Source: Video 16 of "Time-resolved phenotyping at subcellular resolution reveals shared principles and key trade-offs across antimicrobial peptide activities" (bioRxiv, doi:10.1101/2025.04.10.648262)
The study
The authors use time-lapse fluorescence microscopy to compare natural antimicrobial peptides and synthetic mimics under standardized conditions, on sparse cells, dense populations and biofilms.

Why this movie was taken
It is one of a set of biofilm movies, each with a different peptide, plus an untreated control. E. coli ATCC 25922 carrying a GFP plasmid was grown statically on glass for 3 h at 37°C and washed before imaging. The proline-rich peptide Bac7 was added at 2X MIC (measured on dilute cultures) about 1 h after imaging began; a "+ Bac7" label marks treatment. Green: GFP-expressing cells (biomass). Magenta: SYTOX Orange, a dye marking cells with a permeabilized inner membrane. Left: 3D side views of GFP (top) and SYTOX Orange (bottom); right: top view, both overlaid. Renderings are from deconvolved widefield z-stacks (0.6 µm steps), taken every 30 min; printed clock 0 to 23 h. Scale bars 20 µm.

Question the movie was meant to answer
How do biofilm biomass and SYTOX Orange signal behave over time after Bac7 addition?

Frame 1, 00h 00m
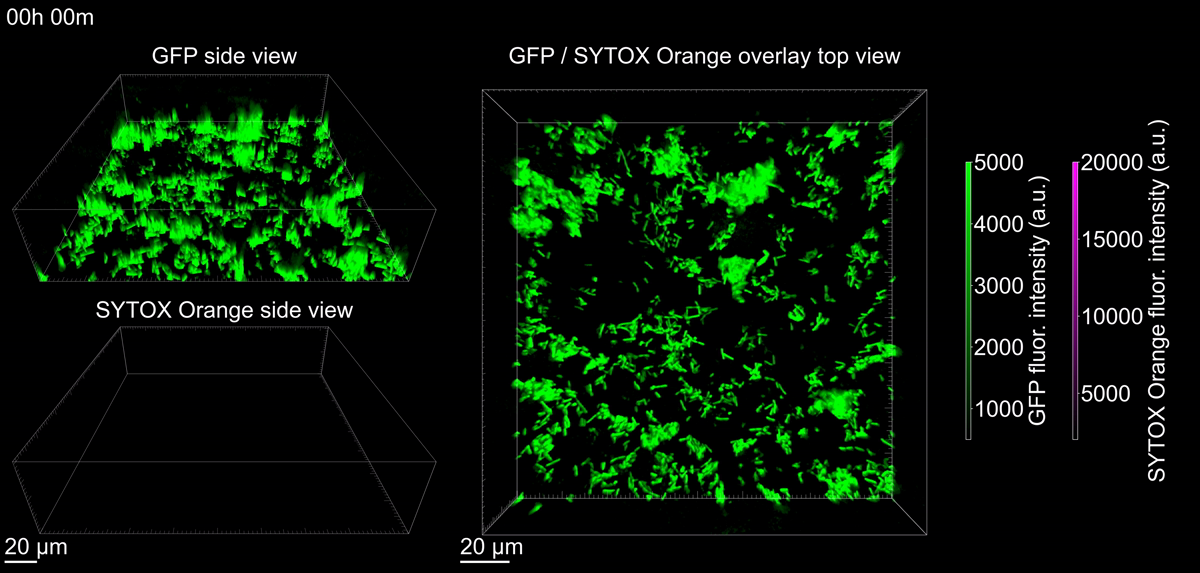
*E. coli* ATCC 25922 is at an early stage of building a biofilm. After 3 h on glass, many rods lie singly or in small groups of neighbours, while others have piled into dense clumps that rise above the surface in the side view, with bare glass still between them. The clumps probably combine growth in place with cells sticking to one another; one frame cannot separate these. With nutrients, attached cells should elongate, divide and fill the gaps, so GFP, made by the cells' own ribosomes, serves as a proxy for biomass.

SYTOX Orange reports a different property: it is kept out by an intact inner membrane and brightens on binding nucleic acid once that barrier fails. No signal rises above the display threshold here, so before treatment the population is essentially unpermeabilized, although this alone does not prove that every cell is growing.

Bac7, due at about 1 h, tests these two readouts against each other. From other work, proline-rich peptides enter largely through the inner-membrane transporter SbmA and block translation at the ribosome, with membrane damage reported mainly at higher doses. Growth could therefore stop without dye entry. Dense clumps might also bind or shelter cells from peptide, and a dose set on dilute cultures may fall short here.

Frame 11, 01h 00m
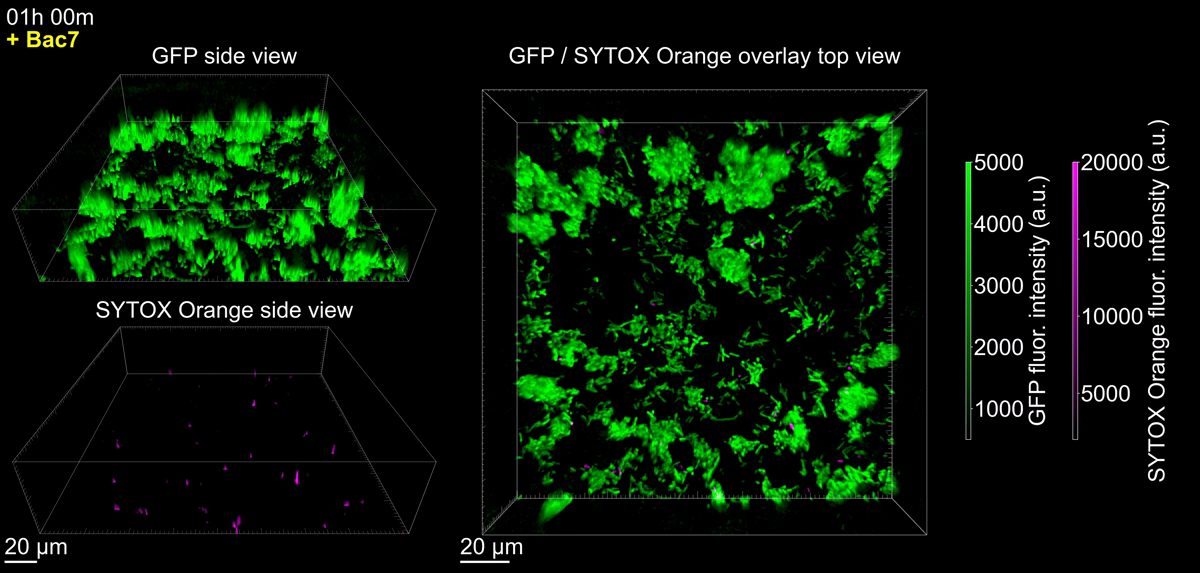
The biofilm grew mainly by enlarging its clumps before Bac7 could have had much time to act. The largest clump widened at 30 min and again by 1 h, several others bulked up and rose higher, and GFP-covered area went from about 24% to 28% while patches of glass stayed bare. That fits division within clumps, probably with some capture of neighbours, since scattered rods also changed position. Many surface rods dimmed in GFP by 30 min, and the untreated biofilm of the same set dims equally, so this is not a peptide effect. Growth probably diluted GFP faster than cells made and matured it, though bleaching could contribute. GFP brightness per cell is therefore an imperfect measure of biomass.

With Bac7 now added, SYTOX Orange marks roughly 30 scattered, cell-sized spots, absent at 30 min, among loose rods and on clumps alike. A small minority of cells has lost the inner-membrane barrier. Companion biofilms given LL-37, PR-39 or Tur1A show similarly few at 1 h, and the untreated one almost none, so the spots probably go with adding peptide. Early damage or the disturbance of addition could each explain so few. Most cells still exclude the dye, which does not show whether their ribosomes are inhibited.

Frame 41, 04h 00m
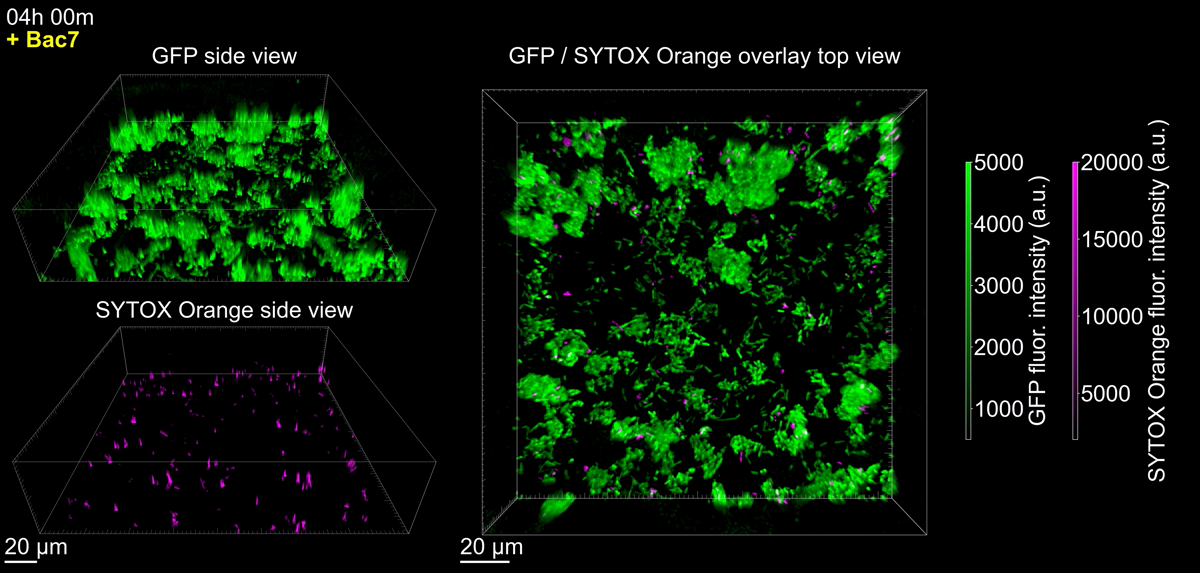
The biofilm has stopped growing, while nearly all its cells keep their inner-membrane barrier. From 1 to 4 h the clumps hold almost the same outlines, many isolated rods keep their positions with no clear elongation or division, and GFP-covered area stays at 27 to 30%. The arrest is evident by 1 h 30 min, before most dye entry. Over the same hours the untreated biofilm enlarges its clumps and fills with GFP-positive cells by 4 h, so nutrient shortage is an unlikely cause. Its cells also keep dimming as they grow, whereas GFP here nearly stops falling, as expected if dilution by growth has ended. The order fits Bac7 entering cells and blocking translation, even within clumps. GFP now reports retained, stable protein rather than ongoing synthesis.

SYTOX Orange-positive cells stay few until about 2 h, rise from 2 h 30 min and reach about 140 by 4 h, on glass and clumps alike. This lag argues against rapid, general membrane lysis; permeabilization is probably a late consequence in cells unable to maintain themselves, or slow direct damage. On sparse glass most new spots lie where no GFP-positive rod was visible half an hour before, and many soon vanish, so part of the rise is probably permeabilized cells drifting in, or cells with too little GFP to see.

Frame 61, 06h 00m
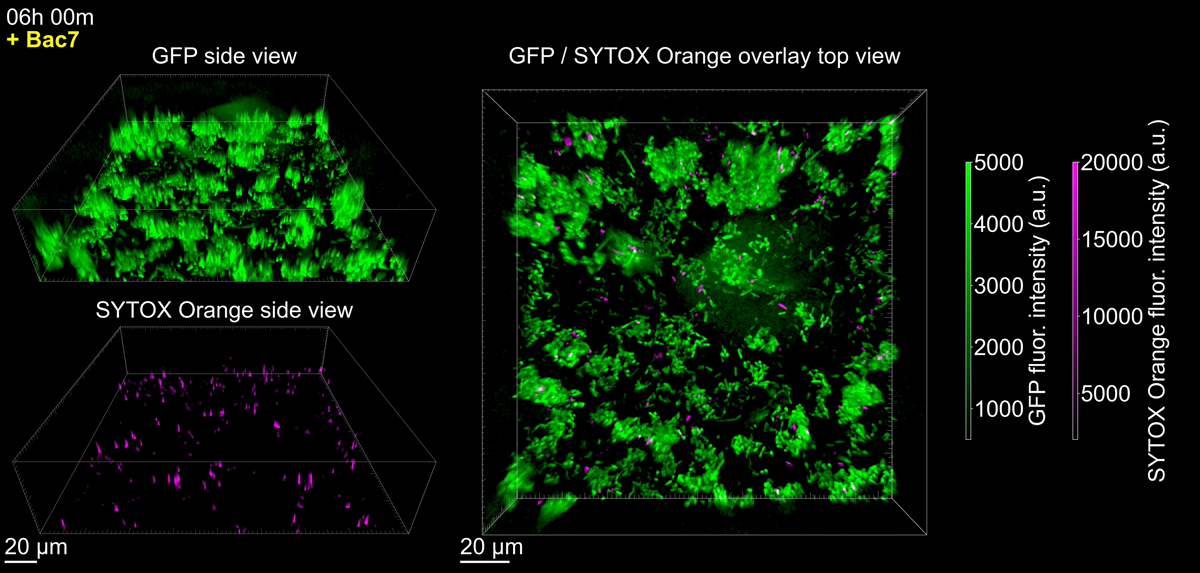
The attached biofilm remains arrested: between 4 and 6 h most established clumps keep their outlines and many rods keep their places, with no clear division. This extends the earlier picture of blocked growth with little lysis, since the GFP-filled cells persist.

The new biomass looks like transport, not regrowth. A small clump appears on previously sparse glass by 4 h 30 min and stays. A filament-like rod some 13 µm long, several times the length of its neighbours, lies nearby at 5 h where the glass had been bare; it points a new way at 5 h 30 min, and by 6 h one end lies beside newly arrived cells. Larger masses appear abruptly by 6 h, one carrying several SYTOX Orange-positive cells. All have probably drifted in. Diffuse GFP appears at different edges at 5 h and 5 h 30 min, then over the central clump at 6 h, probably from floating material above the focal range; the blur hides any change in that clump.

SYTOX Orange-positive cells level off at about 150 to 180 visible spots, a modest minority. Spots on sparse glass often come and go between time points, while those in clumps mostly persist. Most cells still exclude the dye; whether they could recover is untested.

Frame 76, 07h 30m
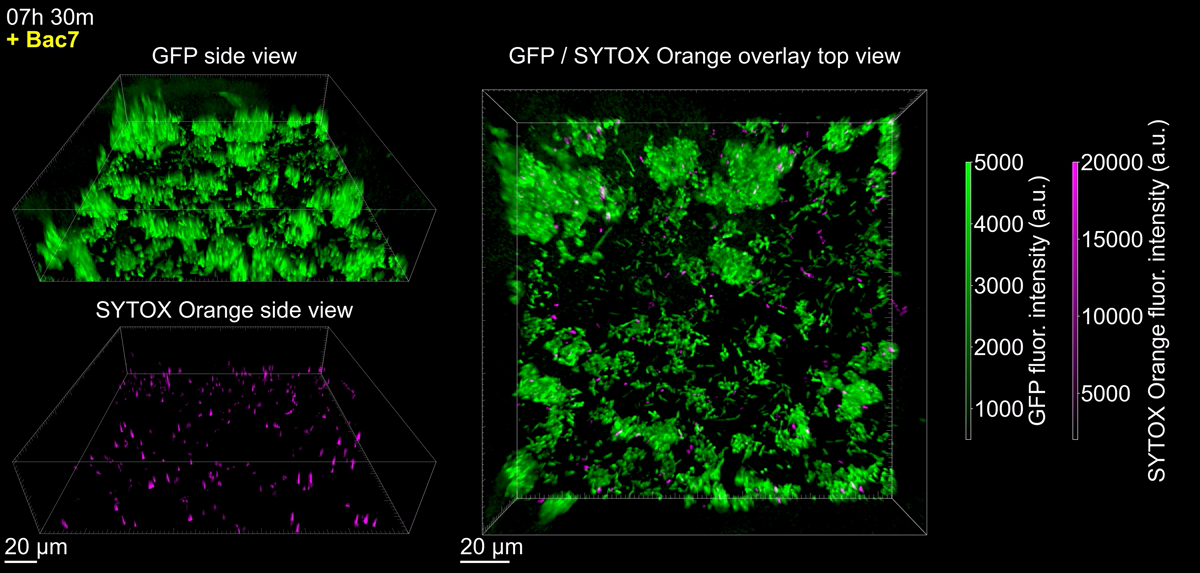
The biofilm remains growth-arrested, and its biomass still changes by clumps moving rather than by cells dividing. Most rods and established clumps stay in place from 6 to 7 h 30 min, whereas the clump near one corner becomes abruptly broader and much taller between 6 h 30 min and 7 h, then holds that form. Blocked cells could hardly make so much biomass in half an hour, so a floating aggregate has probably landed on it. Capture of this kind suggests that surface adhesion outlasts growth.

First contact is not always final. The aggregate with several SYTOX Orange-positive cells that lay over sparse glass at 6 h is gone from there by 6 h 30 min, when a mass with similar marked cells covers the nearest lobe of the corner clump and stays. It is probably the same aggregate, held by other cells where bare glass did not keep it. The central clump is still compact once the haze clears.

SYTOX Orange-positive cells remain a scattered minority. Most cells therefore keep a dye-excluding inner membrane more than six hours into treatment, consistent with Bac7 acting mainly inside cells, though viability is not measured here.

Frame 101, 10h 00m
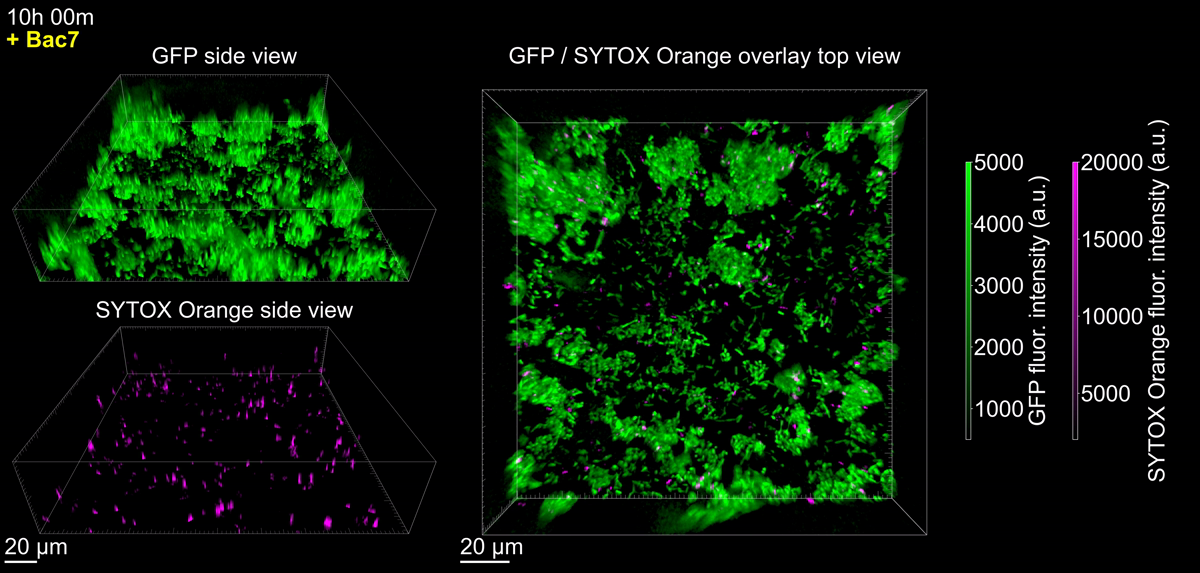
The attached biofilm stays growth-arrested, while loosely held aggregates keep moving across it. Established clumps keep their outlines and many rods their positions from 7 h 30 min to 10 h, again without clear division.

A large aggregate carrying several SYTOX Orange-positive cells appears over sparse rods at 8 h. It is gone from there by 8 h 30 min, when a similar mass lies at the nearby corner and remains there in changing form. It is probably the same aggregate rolling or drifting, which would mean that cell-to-cell cohesion holds where attachment to glass is weak. Surface adhesins or matrix made before arrest could maintain that cohesion. A smaller aggregate with permeabilized cells arrives by 9 h 30 min and is still nearby at 10 h, and a new mass appears at one edge, so added GFP again reflects transport.

SYTOX Orange-positive cells rise slightly at most, some brought in by aggregates. Nine hours after Bac7, most cells still exclude the dye, consistent with prolonged inhibition without widespread membrane failure.

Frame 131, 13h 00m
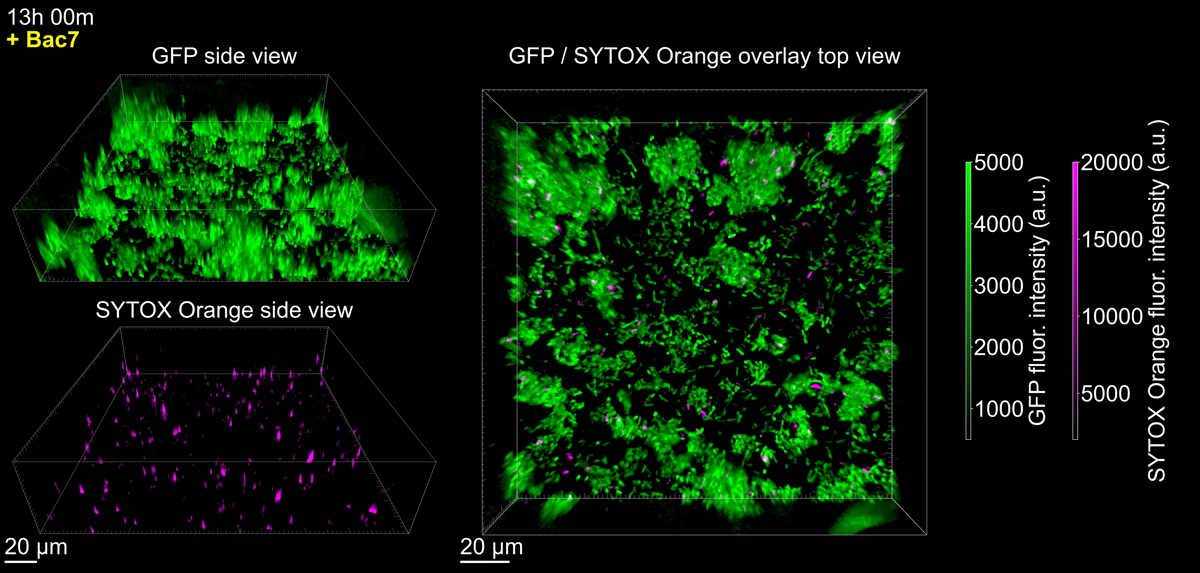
The biofilm stays arrested twelve hours into Bac7 exposure, and its surface is still being rearranged by aggregates that land and hold. Established clumps and many lone rods keep their places from 10 to 13 h without clear elongation or division, so GFP still reports old, stable protein.

The mass that arrived at one edge by 10 h settles over an existing clump by 10 h 30 min and stays there. The small aggregate that came by 9 h 30 min flattens onto its neighbouring clump. Another aggregate overlies an edge clump at 12 h; it, or a similar one, lies on sparser glass at 12 h 30 min and remains, more compact, at 13 h. Cells that no longer grow can thus still stick, probably through adhesins or matrix made earlier.

SYTOX Orange-positive cells show no sustained rise. Individual spots appear and vanish, so new permeabilization is probably balanced by detachment or loss of stainable nucleic acid. A plateau in visible spots therefore need not mean that death has stopped.

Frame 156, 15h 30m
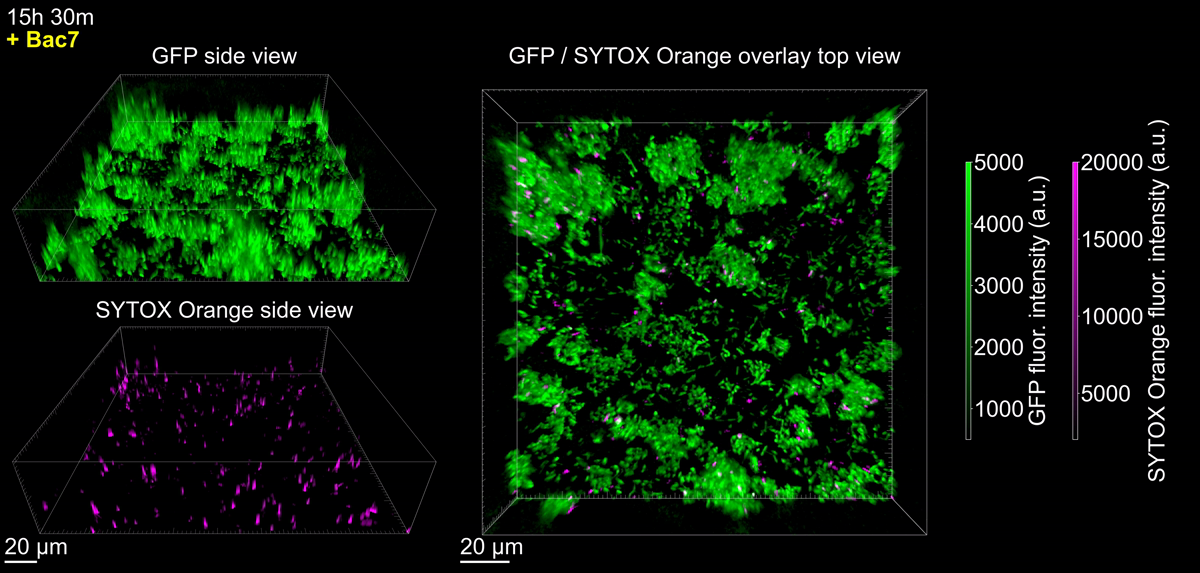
The biofilm remains arrested more than 14 hours after Bac7 was added. Anchored clumps and many lone rods keep their places without clear elongation or division, and GFP persists, so most cells still keep their contents.

The clearest change is mechanical. A loose clump on sparse glass between the central clump and one edge, probably the aggregate that landed by 12 h 30 min, keeps its broad form until 14 h, is narrower and displaced by 14 h 30 min, and by 15 h is drawn out, bent and closer to the central clump. Its cells probably cling to one another while only part of the mass grips the glass, letting fluid motion pivot it.

SYTOX Orange-positive cells hold at about 150 to 165 visible spots until 15 h, and the first sign of a new rise comes at 15 h 30 min, including in the tall corner clump. They remain a scattered minority. A bright group on an edge clump persists through 14 h 30 min, then dims or leaves by 15 h. Slow, cell-by-cell membrane failure after prolonged inhibition, rather than a wave of lysis, probably explains this.

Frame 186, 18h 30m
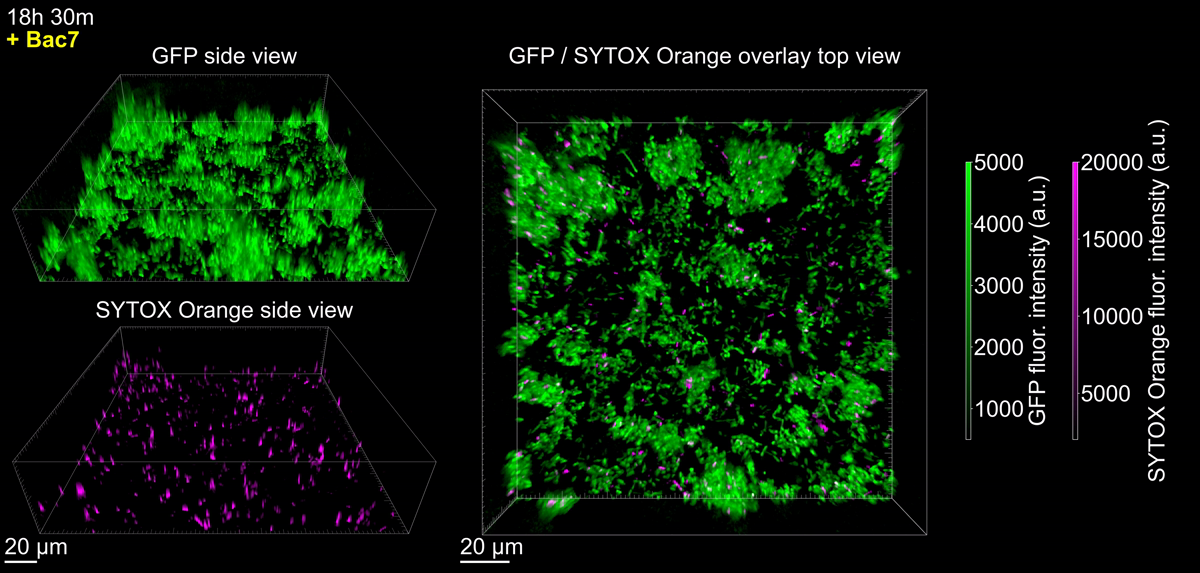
The biofilm is still arrested more than 17 hours into Bac7 exposure, and its inner-membrane failure is creeping up rather than breaking out. The anchored clumps keep their outlines, with no clear elongation or division among the lone rods. SYTOX Orange-positive spots rise steadily by about half, from roughly 180 at 15 h 30 min to 260 at 18 h 30 min, both on the glass and in the tall corner clump, but they remain a minority.

Some marked cells still carry GFP, whereas others show little or none. The dye is a small molecule and GFP a protein, so cells may first admit dye and only later lose cytoplasmic protein as damage widens or the cell breaks down. Isolated rods that stay put and take up dye support part of this: they usually dim but keep some GFP afterwards. Marked cells without GFP may have emptied earlier or drifted in.

The bent clump beside the central one keeps changing shape: its lower end is drawn into a thin tail at 17 h to 18 h, then shortens, while a small separate strand settles against its other side, fitting partial attachment. A small aggregate carrying SYTOX Orange-positive cells appears on the sparse area below the central clump only at 18 h 30 min, too suddenly for growth, so it probably drifted in.

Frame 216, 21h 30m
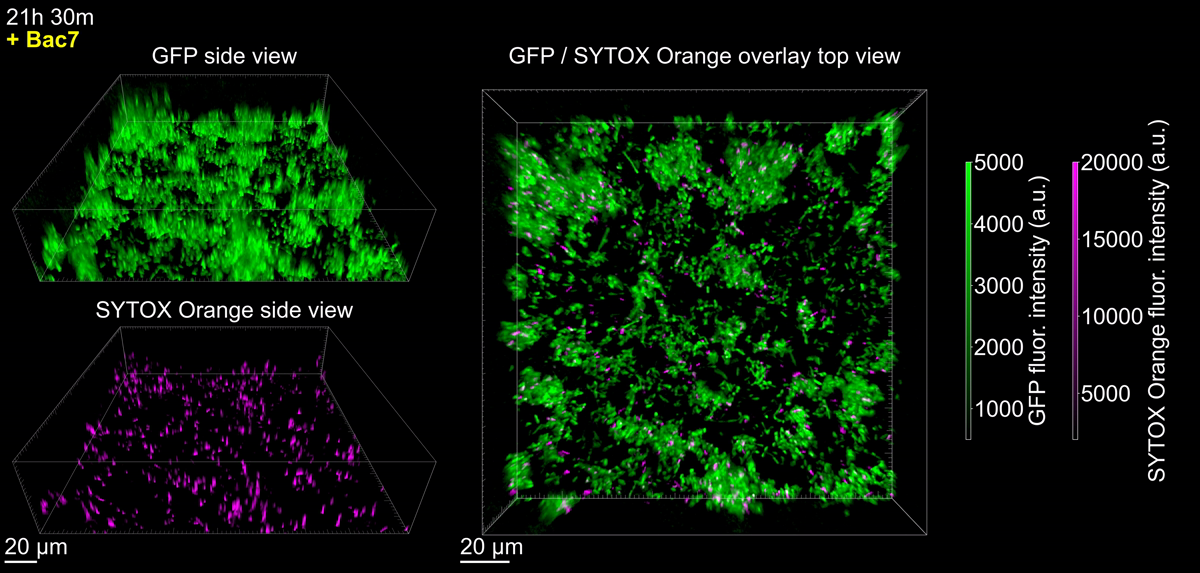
The biofilm remains arrested twenty hours into Bac7 exposure, but inner-membrane failure is now clearly more common, inside dense clumps and on glass alike. Established clumps keep their outlines and lone rods show no clear division, while SYTOX Orange-positive spots rise from about 260 at 18 h 30 min to 400 at 21 h 30 min, including in the tall corner clump and the large clump along the same edge. Seen from above, a marked cell in a clump overlaps GFP from its neighbours, so isolated rods are the better test: those that take up dye in place usually dim but keep part of their GFP, so dye entry need not mean loss of all cytoplasmic protein. Most cells still exclude the dye. The slow rise fits cells failing one by one after long inhibition, although late starvation or slow direct damage by the peptide could contribute.

Loose aggregates continue to move. The one that arrived below the central clump at 18 h 30 min has left that spot by 19 h, when compact masses lie on either side of it; either could be the same aggregate, and both are looser by 20 h 30 min. Another lies near one edge at 19 h and is gone by 19 h 30 min, when a mass appears further along that edge and stays. Adhesion to the surface competes with cohesion, and cells probably spread onto the glass or detach.

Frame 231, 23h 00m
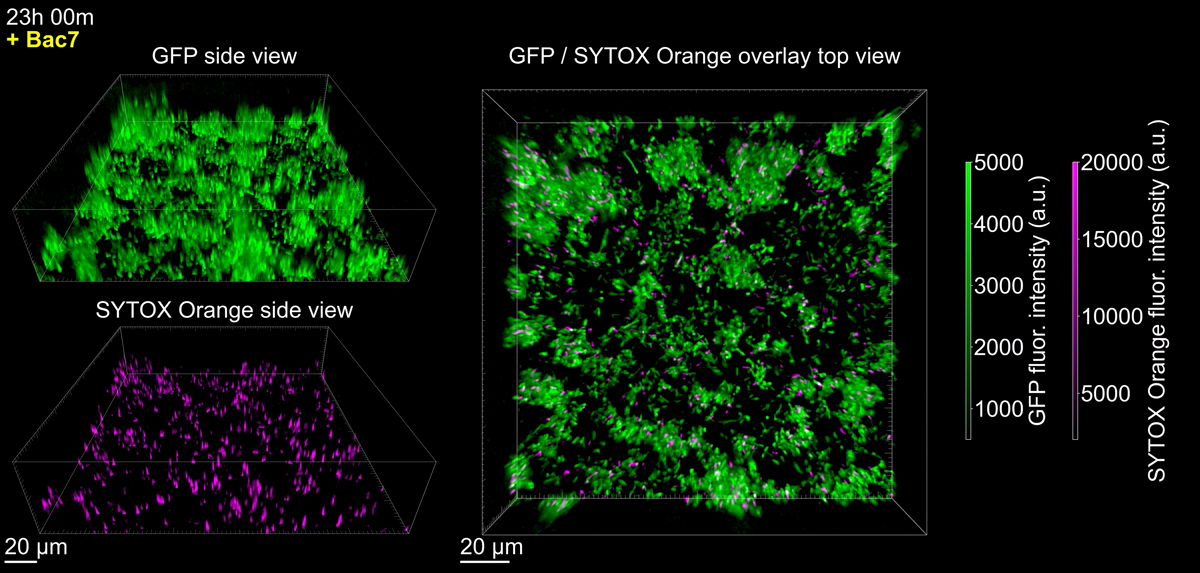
The biofilm ends the movie as it has been since the first hour or so of Bac7 exposure: arrested, largely intact, and losing inner-membrane integrity cell by cell. Anchored clumps keep their outlines, and even an unusually long rod near the tall corner clump, about 10 µm, stays beside the same tuft of cells with no clear lengthening or division. A wispy GFP-positive strand extends past one edge at 22 h and is gone by 22 h 30 min, probably a drifting aggregate that failed to attach.

SYTOX Orange-positive spots rise from about 400 to 460 in the last 90 min, so permeabilization is still under way at the end. They cover only about a tenth of the GFP-covered area, so marked cells remain a minority. Across the movie, biomass stops growing well before permeabilization becomes common. That fits Bac7 stopping translation inside cells, with membrane failure a slow, probably secondary outcome. Retained biomass is not proof of survival: dye-excluding cells may be dead, inhibited or able to recover, which only regrowth after peptide removal could separate. The untreated biofilm overgrows the field within hours, so starvation does not explain the early arrest, although it could contribute to late membrane failure.

